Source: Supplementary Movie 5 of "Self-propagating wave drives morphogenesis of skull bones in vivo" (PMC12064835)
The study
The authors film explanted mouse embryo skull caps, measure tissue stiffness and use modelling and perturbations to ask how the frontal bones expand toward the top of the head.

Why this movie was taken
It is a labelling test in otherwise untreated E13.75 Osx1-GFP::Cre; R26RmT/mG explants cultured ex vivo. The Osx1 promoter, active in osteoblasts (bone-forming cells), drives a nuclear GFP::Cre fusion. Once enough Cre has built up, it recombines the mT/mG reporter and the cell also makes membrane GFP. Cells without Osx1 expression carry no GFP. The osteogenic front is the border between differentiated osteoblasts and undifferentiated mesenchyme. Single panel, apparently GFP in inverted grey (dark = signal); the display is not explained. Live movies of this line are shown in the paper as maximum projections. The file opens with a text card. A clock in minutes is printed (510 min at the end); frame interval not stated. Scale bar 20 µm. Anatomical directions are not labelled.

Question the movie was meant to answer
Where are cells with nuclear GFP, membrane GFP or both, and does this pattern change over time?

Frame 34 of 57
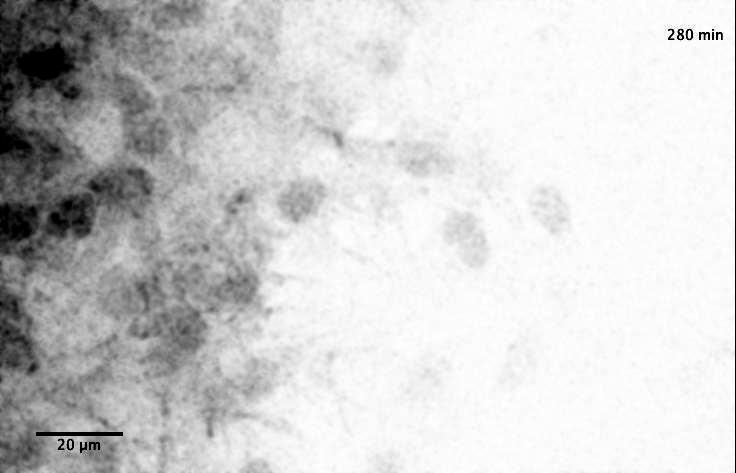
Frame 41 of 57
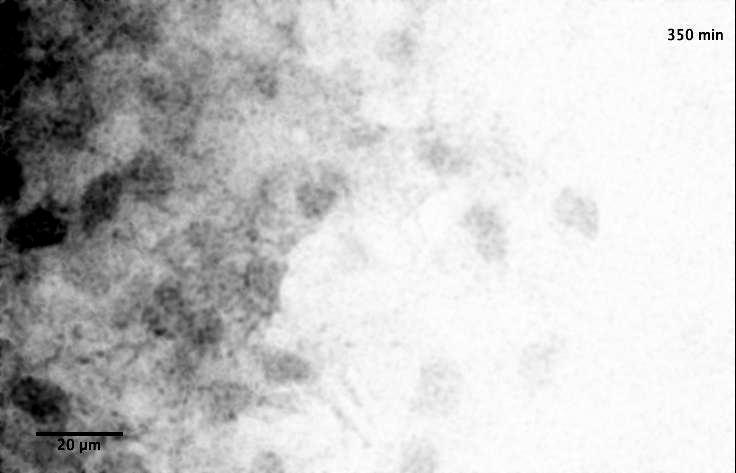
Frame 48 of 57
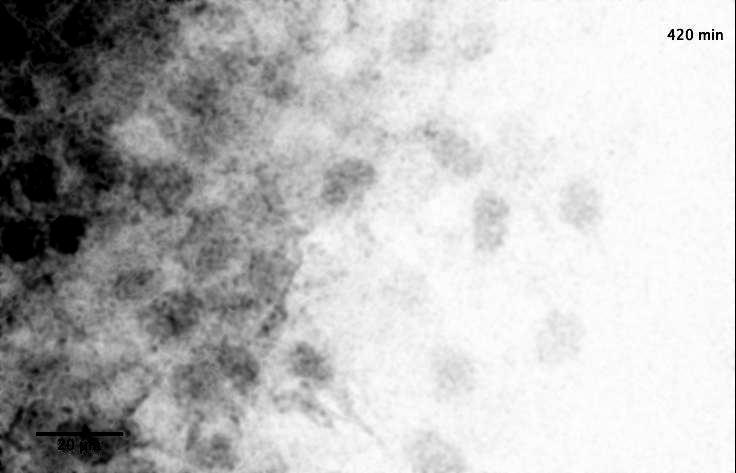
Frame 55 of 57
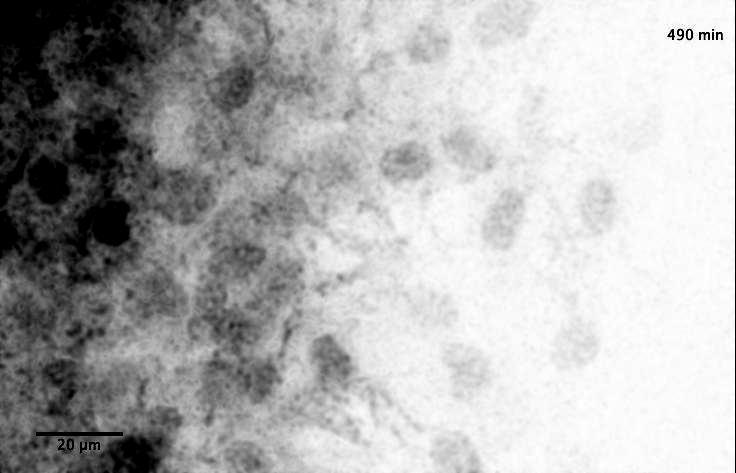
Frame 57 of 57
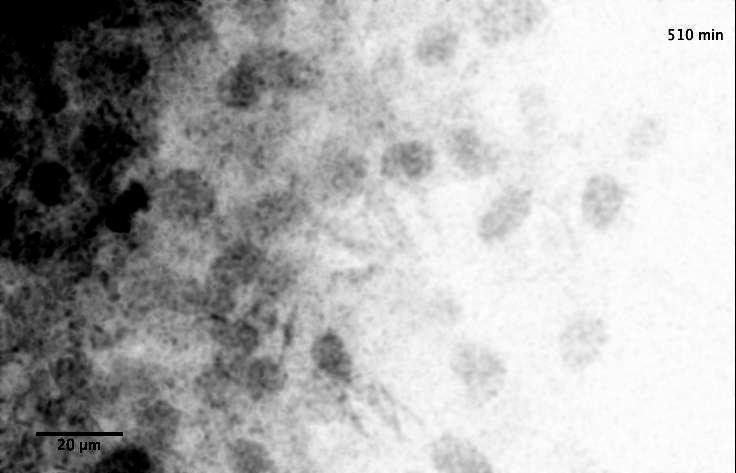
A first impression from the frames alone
The front gains on the leaders while they nearly stall. Seen: the leaders advance with the bone early on, but after about 360 min the upper margin nucleus moves far more than the three leaders and its gap to the nearest one falls to about 15 µm. The fainter leaders nearer the lower margin do not show the same closing, because the lower margin nucleus advances much less. Inference: rigid explant drift cannot produce this. Local migration, pushing from divisions and crowding behind, or resistance in the mesenchyme ahead could compress the space between them. It also suggests that nuclear-only cells can join the bone by being overtaken, not only by differentiating at its edge.

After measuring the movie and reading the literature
One bone-edge nucleus jumps toward cells ahead
In one film of a growing mouse skull explant, one of nine followed nuclei, lying at the edge of the bone, moved forward about 10 to 12 µm in 50 minutes while the other eight moved far less, so most of the apparent catching-up of the bone edge is one short event in one nucleus, of unknown cause.

Three things could not be tested: true depth, whether the moving object is a single cell, and what drives it. There is no z, no isolated membrane outline, no perturbation and no second movie of this line. What follows is one event in one projected movie.

The reader's distances are right. The upper margin nucleus closes from 29.6 to 13.8 µm on its nearest leader between 360 and 500 min, and by about the same amount on the other two. The timing and the subject need narrowing. The gap shrinks only slowly until about 400 min, then halves by about 480 min. In that window 1 of 9 hand-followed nuclei bursts: 14.8 µm/h against 0.8-5.7 for the other eight. Its leading edge jumps too, and it is elongated before and during the jump.

The leaders' stall is shared by the other followed nuclei and by the field in general; the paper's own tracks also flatten by six hours (Figs. 2B, 3B). The three leaders keep their mutual spacing, so compression among them is not seen. Regional flow shows at most a shallow peak at the upper front and none below; a synthetic shift was recovered.

Several measurements go against a one-cell reading. The lower margin nucleus also gained on its leader, by up to 9 µm, earlier (240-360 min), though only about 4 µm of that is from frames where it is clearly separate. Thus 2 of 2 followed margin nuclei closed a gap at some time. Summed contrast of the sprinter drops by about a third, and it looks two-lobed at frames 48-49, as two overlapped nuclei would. An unreliable track in the upper bone was also fast. In an automatic run 4 of 835 main-movie windows exceeded 8 µm/h over neighbours, of which one is the sprinter; an unchecked track ties with it, and backward outliers were commoner. Movies 3 and 4 gave none (0 of 820, 0 of 917), but they stop before this time point and lack the membrane reporter.

A short single-nucleus movement remains the best account, at about 60%; separation of overlapped nuclei and convergent flow are live rivals. Being overtaken as a route into bone is not shown: 0 of 3 upper leaders is passed.

The source paper does not describe the event in what I read; it does show fast front cells, models a speed peak there, and says migration and displacement cannot be separated. Episodic motility of single bone-lineage cells is known in culture (PMC6759523). What is left as new is the setting, with n = 1.

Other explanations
1. Two nuclei overlapped in the projection separate: about 20%. For: area 86 to about 65 µm² (back to 79 by the end), contrast drop, two lobes at frames 48-49, another nucleus at the vacated site by 55-57. Against: the leading edge still jumps about 53 px in five frames, and little is left at the old site in frames 51-53.
2. Convergent flow or crowding from behind: about 15%. For: weak PIV peak near the upper front; LM also gained earlier; N4 (unreliable) moved fast behind; the paper's model predicts a peak. Against: sudden onset, constant leader spacing, lower half flat. The one nucleus just behind U with a usable track (N2) moved only about 4 µm in the burst; n = 1, so pushing is not excluded.
3. Tilt or focus change: about 3%. Neighbours do not share the jump. A constant depth difference between U and L1 is not excluded.
4. Division with the front daughter thrown forward: about 2%. No mitotic figure seen at 10 min sampling.
5. Rigid drift: excluded for the relative motion; may supply the common motion.

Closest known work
PMC12064835 (source, opened). Same: tissue, fast front cells, slowing in culture, few rearrangements. Left as new: one short nuclear jump towards a nuclear-only cell.
PMC6759523 (nearest independent paper, opened at motility passages). Same: bone-lineage cells move individually with periods of motility and inactivity (mean 4.8 µm/h in early calvarial culture). Differs: late osteoblasts/preosteocytes in dissociated culture, no osteogenic front. Left as new: only the setting and timing, n = 1.
PMC11322166 (not opened, abstract opening only): zebrafish suture lineage tracing.
Seven searches listed no report of this event in titles and openings; that is a limited search.

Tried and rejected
Template tracking of U slips about 12 px late as the nucleus changes shape; checked against frame-wise centroids, leading edge and by eye. Backward tracks of B1-B3 before about frame 30 and LM before about frame 34 are unreliable. N4 and N5 merge with neighbours; they moved fast and are reported as evidence against, but not relied on. The automatic outlier run is not decisive: 3 of the 4 main-movie windows above 8 µm/h are not U and were not checked by eye. Membrane gain by leaders undecided: signal beside L1 rises but so does haze. One outlier run gave no output and one script failed on a missing module.

